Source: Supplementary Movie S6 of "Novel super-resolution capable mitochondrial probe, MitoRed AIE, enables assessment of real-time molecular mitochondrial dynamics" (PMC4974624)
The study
The authors test a red fluorescent mitochondrial dye, MitoRed AIE, in living COS-7 cells, using super-resolution imaging (dSTORM) and tracking of single dye molecules in untreated and deliberately stressed mitochondria.

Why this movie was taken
It belongs to the light-stress condition, in which mitochondria are exposed to high 405 nm laser power (5 kW/cm2). Whether the exposure runs through the whole movie is not stated. Each dot is one computed position of a dye molecule, not a conventional fluorescence image; the dye labels mainly mitochondrial membranes. The single panel first shows all positions from the whole recording together, then switches to the time series. Colour gives only time of detection, from red (frame 0) through yellow, green and cyan to blue (frame 100000), at 10 ms per camera frame, so the bar spans about 1000 s. Colour does not report depth or a biological signal. Scale bar 4 µm. Scattered dots also appear outside the dense clusters.

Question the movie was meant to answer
Do the shape and arrangement of the labelled mitochondria change over the recording under this light, and if so how and when?

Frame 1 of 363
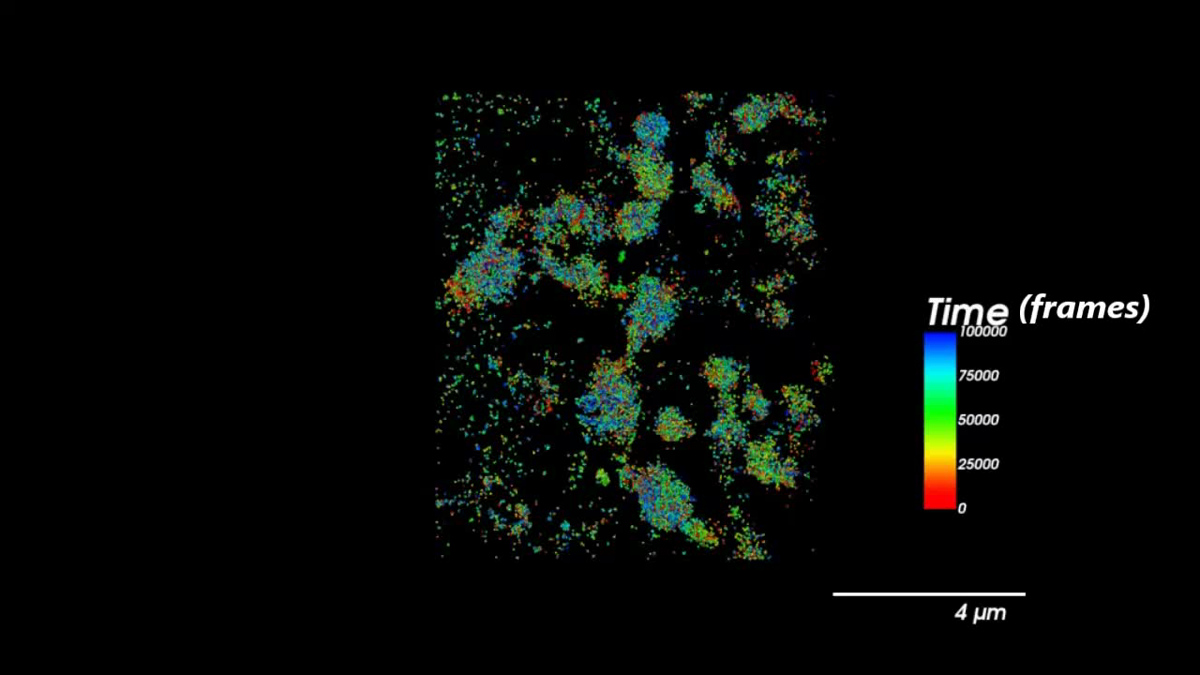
Mitochondria in a living COS-7 cell are mapped here through single molecules of MitoRed AIE, a dye that sits mainly in their membranes. In healthy COS-7 cells, mitochondria are typically tubules a few hundred nanometres wide and several micrometres long. Fission, fusion and movement along microtubules keep reshaping them, while the inner membrane maintains the voltage that drives ATP synthesis. Intense 405 nm light challenges this: in other work, flavins, porphyrins and bound dyes absorb violet light and generate reactive oxygen species, which can depolarise the inner membrane, let water into the matrix, and make tubules swell or fragment.

This opening view pools about 1000 s of detections, so it shows everywhere labelled membrane was found rather than the starting state. Many mitochondria appear as rounded or oval bodies about 1 µm across, some in beaded chains or joined by narrow necks, with few long, even tubules. That fits swelling and fragmentation, although movement during recording would also broaden the outlines. Early detections gather at some margins, such as one end of the large leftmost body, while late ones dominate certain round bodies, hinting that membranes shifted or changed shape. The sparse dots between clusters may be dye outside mitochondria or false detections. The time series must show the order of events.

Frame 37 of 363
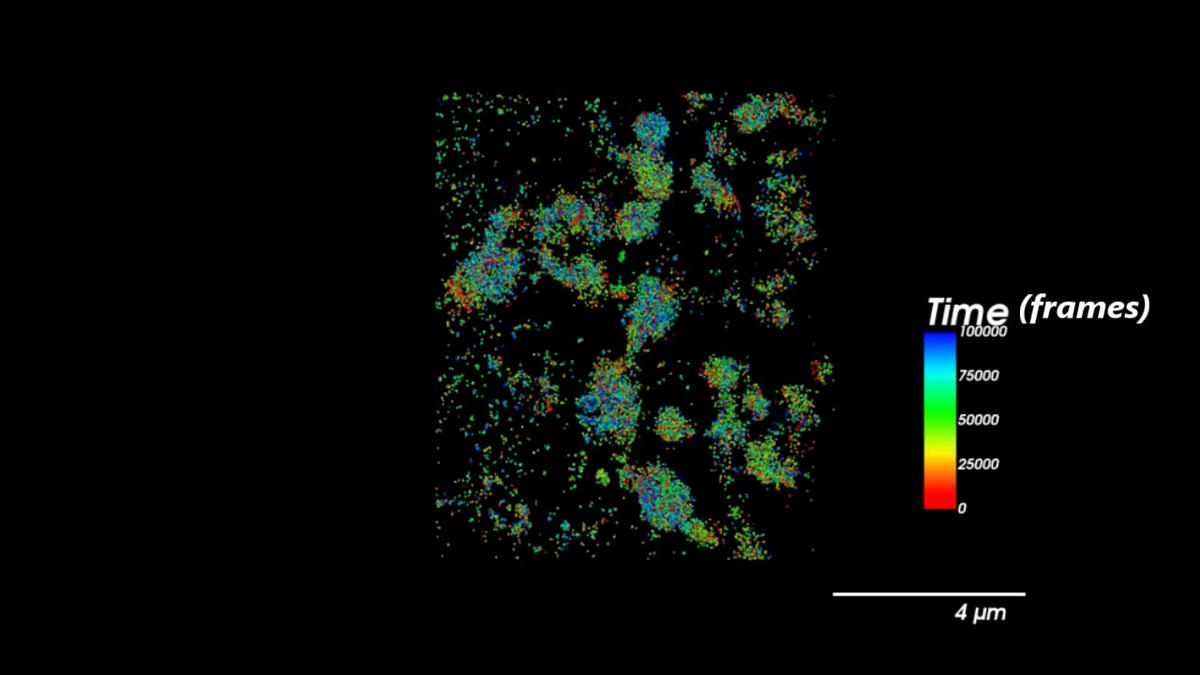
The mitochondria have not visibly changed, because the movie is still showing the pooled map of the whole recording: every body, neck and stray detection stays where it was. No biological time has passed here, so this stillness does not mean that the mitochondria tolerated the light.

The map does offer one more clue to test. In the large rounded mitochondrion below the centre, early-to-middle detections are concentrated at the end facing its tapered upper neighbour, while late ones crowd the opposite flank in a small curved patch. The membrane may have retracted from that neighbour and rounded up, as a swelling tubule would, or the whole organelle may simply have drifted. Uneven dye blinking or binding could also produce this pattern. If it rounded up, the time series should show a narrow early outline broadening in place; if it drifted, the outline should move without changing shape.

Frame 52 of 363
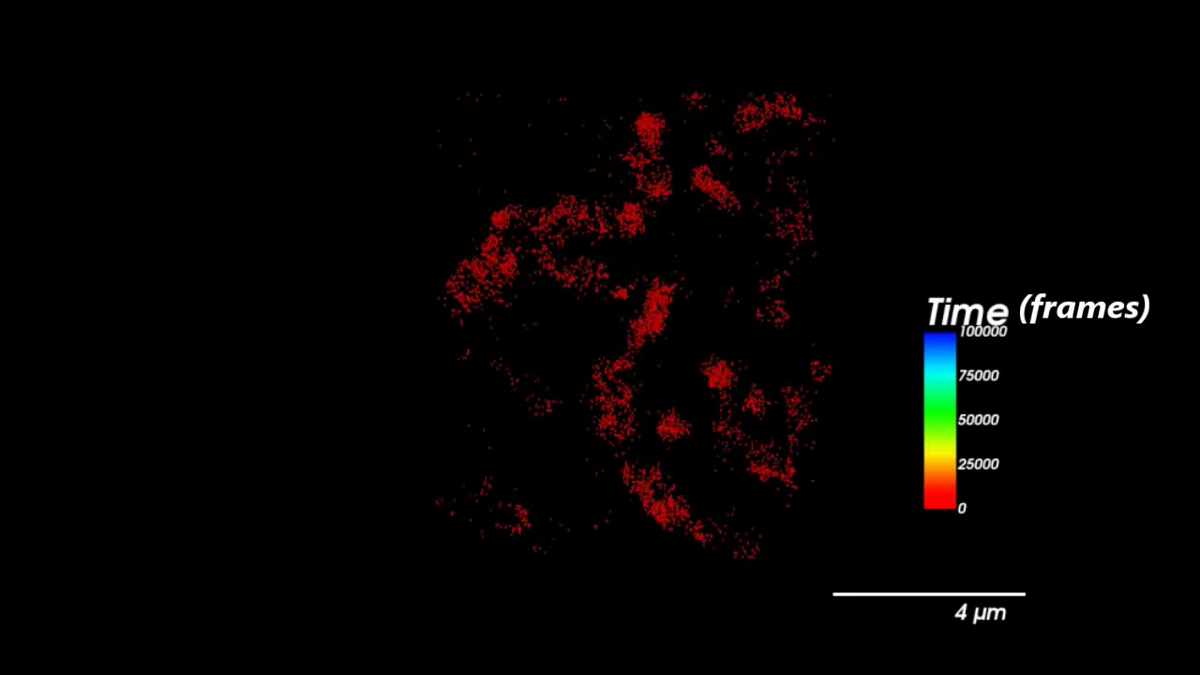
The time series has begun, and in this earliest slice (by the time scale, roughly the first 100 s) several mitochondria still look like slender tubules. The central one is a slanting rod about 0.6 µm wide and 1.4 µm long, against a rounded body about 1 µm wide in the pooled map. It tapers into a bridge to its lower neighbour, itself about 0.8 by 1.9 µm and not yet at the flank where late detections crowd. The lowest large mitochondrion is likewise oblique, about 0.7 by 1.7 µm. At upper left the membrane runs as an almost unbroken chain to the foot of the upper central chain.

This favours later shortening or swelling over simple drift. However, fewer detections also make an outline look thinner, so the broadening must be seen in later slices. Some small mitochondria, including the one right of the lower body, are already compact, so not all rounding developed during recording. Few detections lie between mitochondria, so most of the scatter must come later, perhaps from dye leaving depolarised membranes or from false detections.

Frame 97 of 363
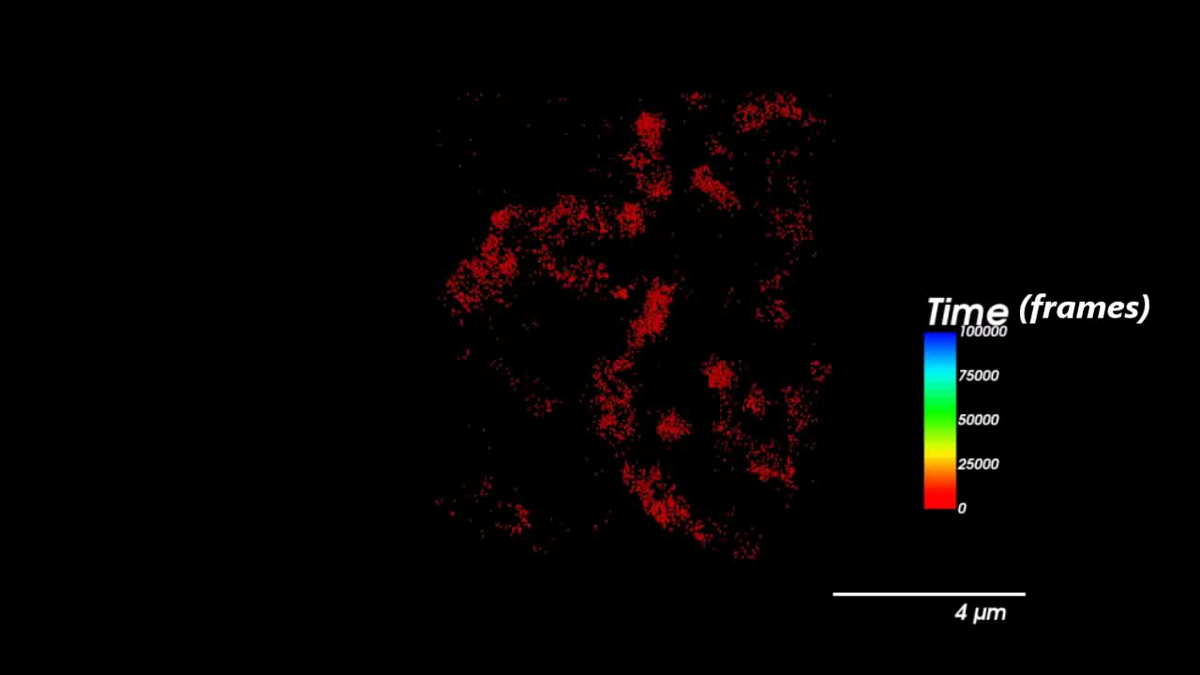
The mitochondria show no change here, because the same early slice is still being held: the detections keep their positions throughout. No new biological time has demonstrably passed, so this is neither evidence of resistance to the light nor a measure of how long these shapes lasted.

The slice does serve as an early reference for later swelling. The short rod above and to the right of the central mitochondrion is only about 0.4 µm wide and just over 1 µm long, within the usual calibre of a COS-7 tubule, so its membrane had probably not ballooned yet. The lower neighbour of the central rod, at about 0.8 µm, is twice as wide. Mitochondria therefore differ in width already, perhaps through unequal early stress, ordinary variation or movement within the slice. Swelling would have to show as the rods widening without an equal loss of length; simple rounding would shorten them as they widen.

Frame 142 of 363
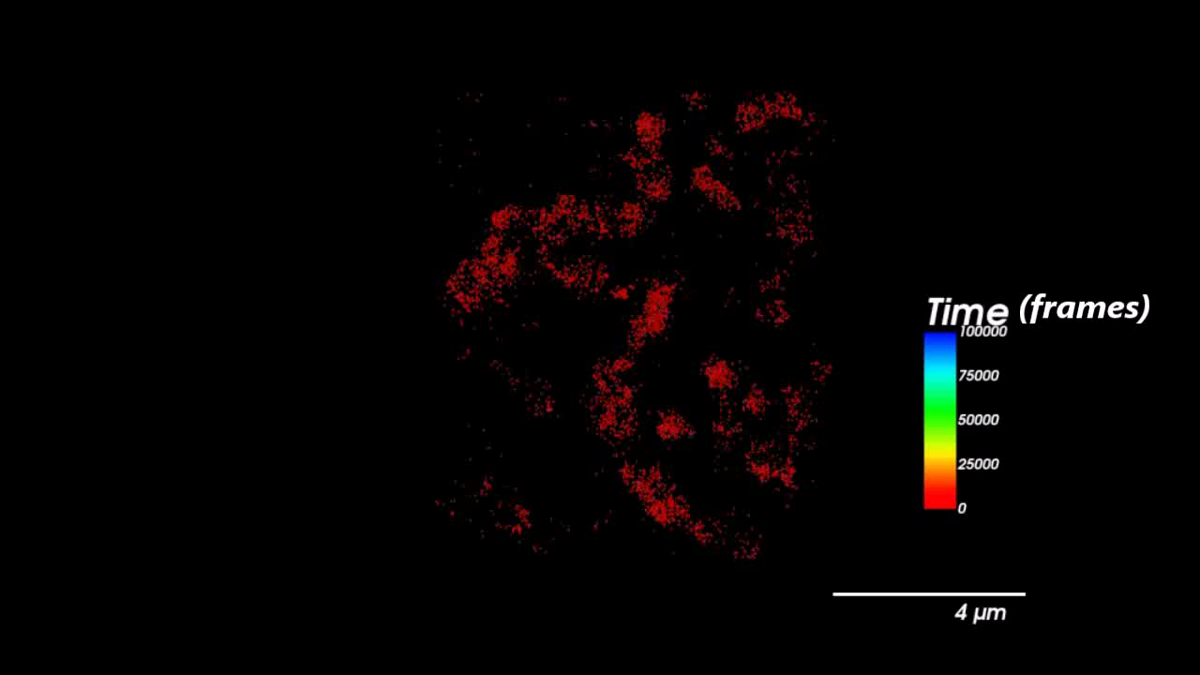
The mitochondria have kept their shapes and places so far: the early pattern is held for most of this interval, then shifts slightly only at its end, probably as a new set of dye molecules begins to be sampled. Single molecules light up briefly, so a modest reshuffling of positions along the same membranes is expected even when the organelle is still. The central rod remains about 0.6 µm wide and the short rod above it about 0.4 µm, so neither shows the widening expected if water were entering the matrix.

The one hint of change is in the bridge from the central rod to its lower neighbour, which loses nearly half its detections at the end of the interval, while both bodies stay as dense as before. Membrane may be leaving a thin connection, or the few dye sites in it may simply not be firing. Small clumps in the mitochondrion at the lower right edge of the network are no easier to separate from chance. Detection times remain within about the first 120 s.

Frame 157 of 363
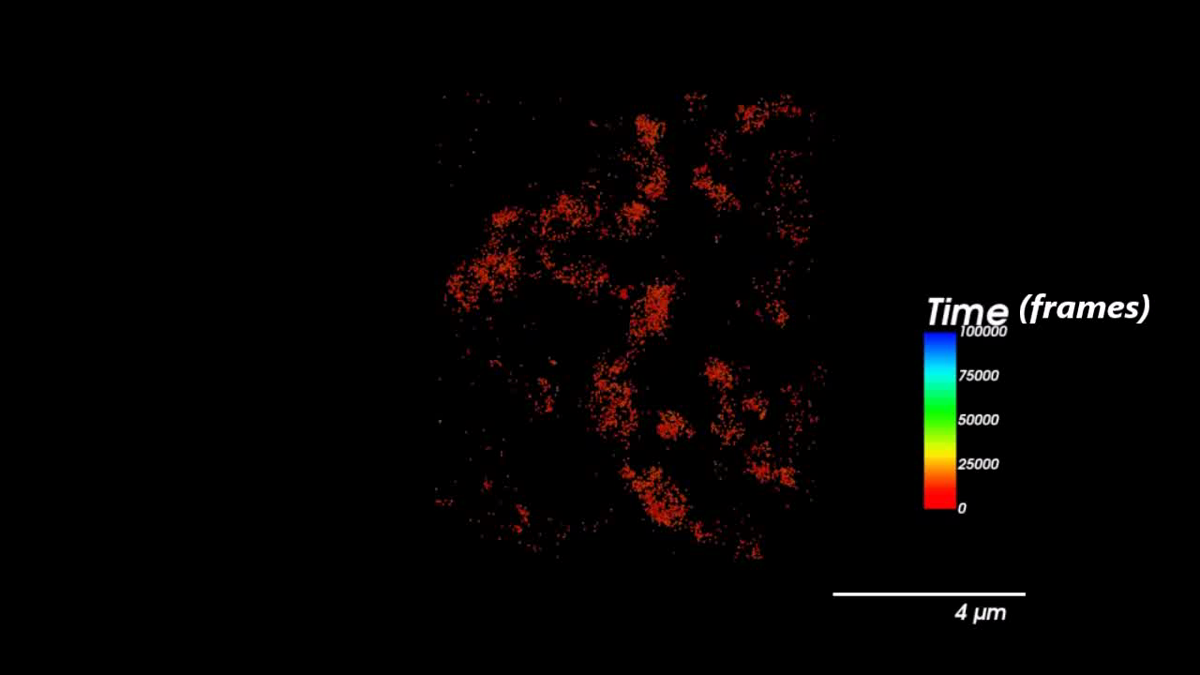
The thin connections between mitochondria are emptying while the bodies stay in place, as later detections replace the earliest ones and the sample moves to very roughly 50 to 150 s. At upper left, the stretch joining the chain's rounded junction body to the foot of the upper central chain loses about half its detections, and the neck between the leftmost mitochondrion and the small body above it loses more than two thirds. The bridge below the central rod is also sparse. Loss from several links at once, beside bodies that remain dense, fits membrane drawing out of narrow necks, an early step towards fragmentation, although a neck offers few dye sites and fission cannot be resolved.

The lowest large mitochondrion, earlier a slimmer oblique body, now looks more oval and is nearly 0.8 µm across. The lower half of the central rod has gained detections along its left flank, but it is hardly wider than before. This is only a first hint of broadening in place, and a slight shift or bend could also produce it. The short rod shows two denser ends but has not widened, so neither division nor general swelling is established.

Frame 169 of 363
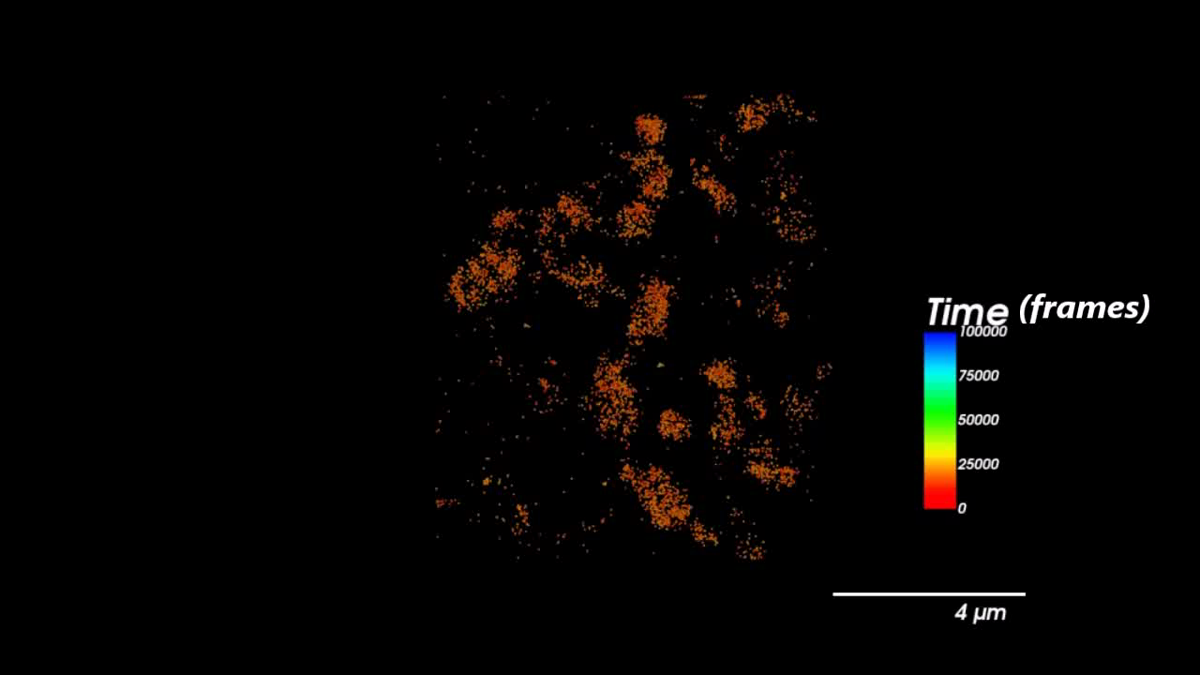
Mitochondrial membrane is now gathering into more compact bodies while the thin connections between them fade. In this slice, roughly 135 to 210 s, the stretch between the upper left chain and the foot of the upper central chain has emptied almost completely, so that what began as one chain now shows two separate parts. The foot body has filled out to about 0.6 by 0.95 µm. The leftmost mitochondrion has become a more even oval and has largely lost its link to the small body above it. The bridge from the central rod to its lower neighbour is reduced to a few detections.

Because the bodies stay densely sampled as the links empty, fewer detections overall would not explain this well. Membrane probably retracts from the necks as stressed tubules round up, although true fission is unproven: a neck offers few dye sites.

Rounding remains uneven. The central rod is still oblique and only about 0.65 µm wide. The short rod looks more continuous, so its earlier two-ended beading was probably a sampling effect.

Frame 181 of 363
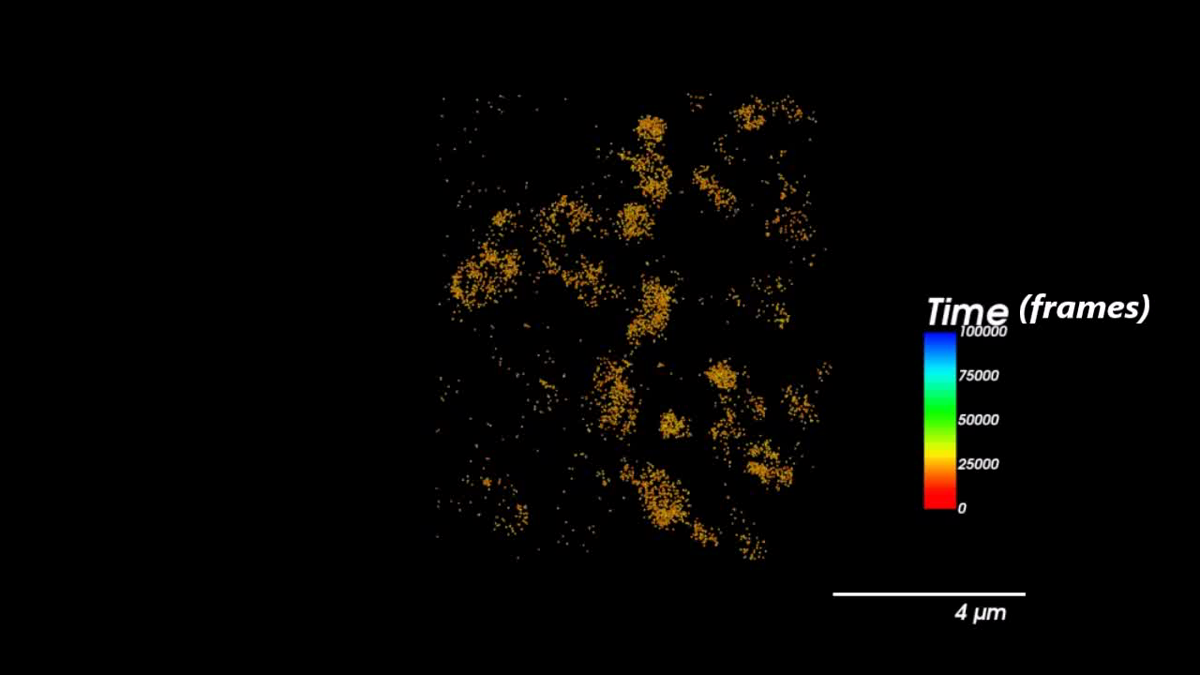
Rounding continues locally, but most mitochondria hold their shape as sampling moves to roughly 200 to 270 s. The body at the foot of the upper central chain has gone from oblique to nearly circular, about 0.7 µm across, as expected if water entry or loss of tension from a neighbouring tubule lets the membrane relax towards a sphere. Its former connection to the upper left chain is still empty, so release from that side is a reasonable explanation. On the right, the compact upper mitochondrion stays densely sampled while the strand below it thins, again favouring membrane gathering into bodies, although uneven dye blinking could contribute.

The leftmost mitochondrion now shows a small empty patch near its lower end. A swelling matrix could push inner membrane outward and leave such a space, but sparse sampling could too.

The central rod remains oblique, about 0.7 µm wide, and has not ballooned. A few detections still trail from its tail towards its lower neighbour, so a thin connection may persist.

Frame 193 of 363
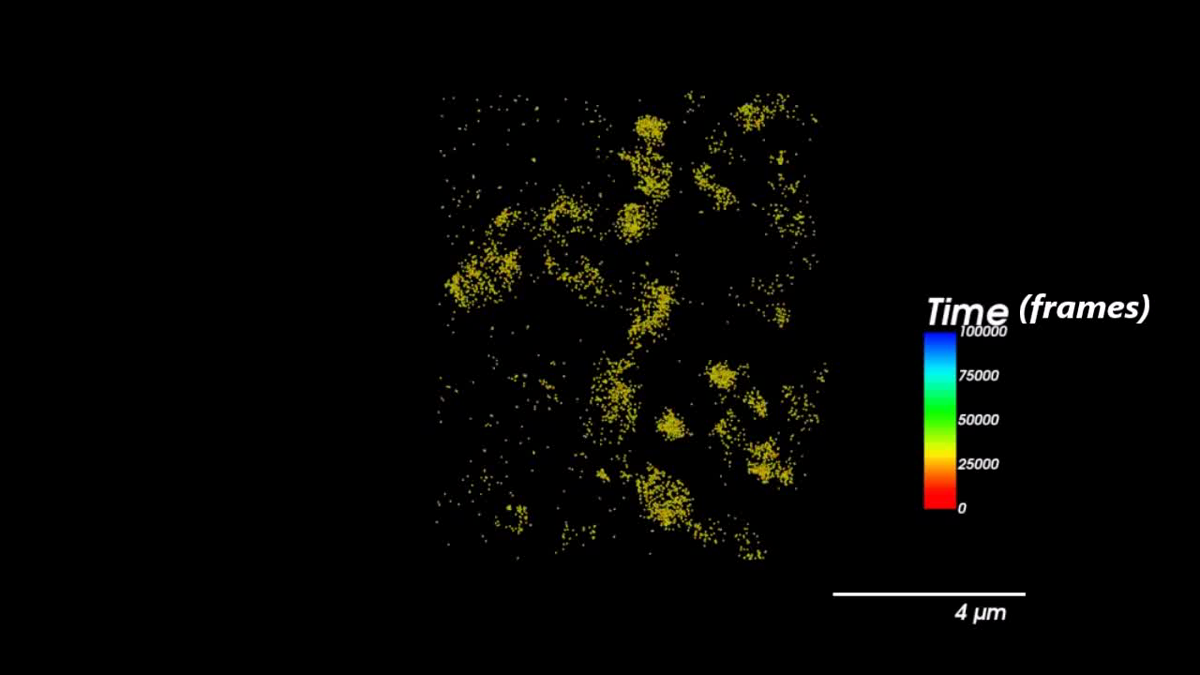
Rounding is now clearest in the lowest large mitochondrion, while most of its neighbours keep their shape as sampling moves to roughly 280 to 340 s. Its upper left extension and the small body trailing from its lower right end both lose detections as the main body becomes a broader, shorter oval, about 0.9 by 1.4 µm. Membrane is probably drawing in from the ends, with or without water entry, though uneven dye sampling could thin the ends too. In the group to its upper right, the lower pair also becomes more compact.

The central rod has not widened, and a trail of detections keeps linking its tail to its lower neighbour, so these two probably have not divided. That neighbour is now about 1.45 µm long, against 1.9 µm in the first slice, with a denser middle and a sparse fringe.

The leftmost mitochondrion's empty patch has filled, so it was probably a sampling effect. Its neck to the small body above has regained only part of its early detections and remains much sparser than the bodies. Scatter outside mitochondria rises slightly, but dye release is unproven.

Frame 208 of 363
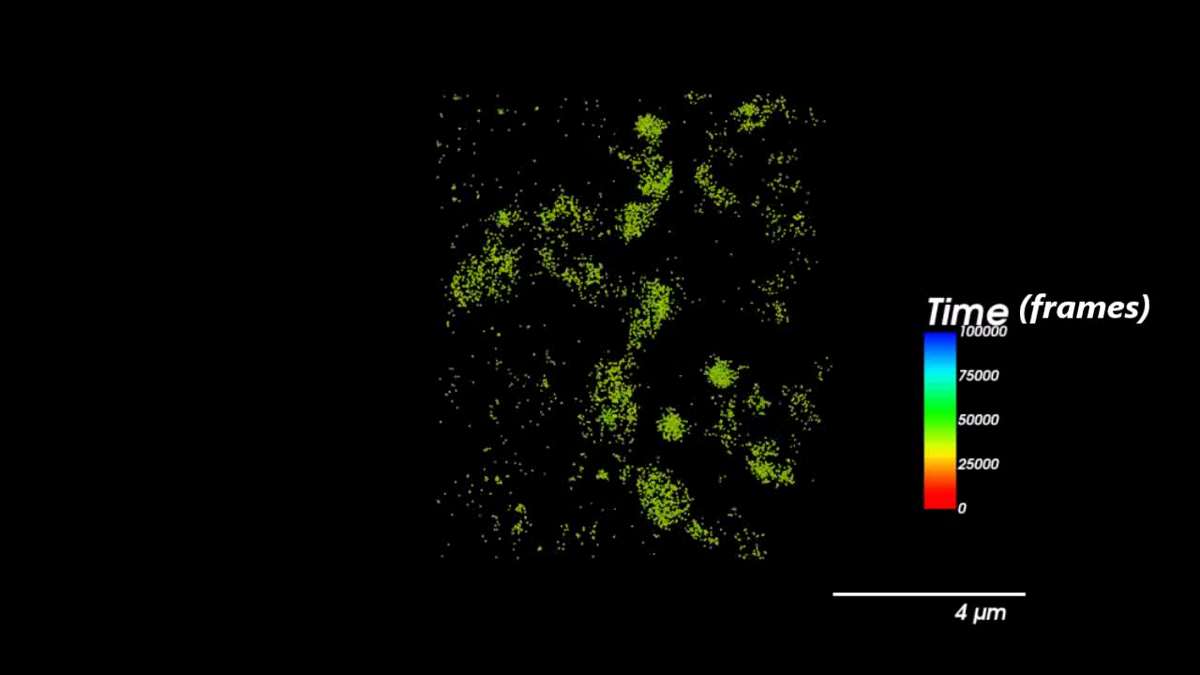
Rounding is not a one-way process here: the foot of the upper central chain, nearly circular and set apart a slice ago, is again oblique and meets the body above it as sampling moves to roughly 350 to 400 s. Detections gather on the facing sides of both bodies while the upper body's far left side thins, so membrane has probably shifted or stretched along a surviving connection. Renewed fusion is possible, but touching outlines do not prove that membranes or matrix have joined.

The central rod remains narrow and now tapers into a tail towards its lower neighbour, which has gained a dense patch at its far end, perhaps from local membrane gathering or a burst of dye detections. Neither has ballooned. The lowest large mitochondrion stays a broad oval, but the small body trailing from it is densely sampled again, so its earlier thinning was probably not membrane withdrawal. Swelling thus remains local, without synchronous collapse.

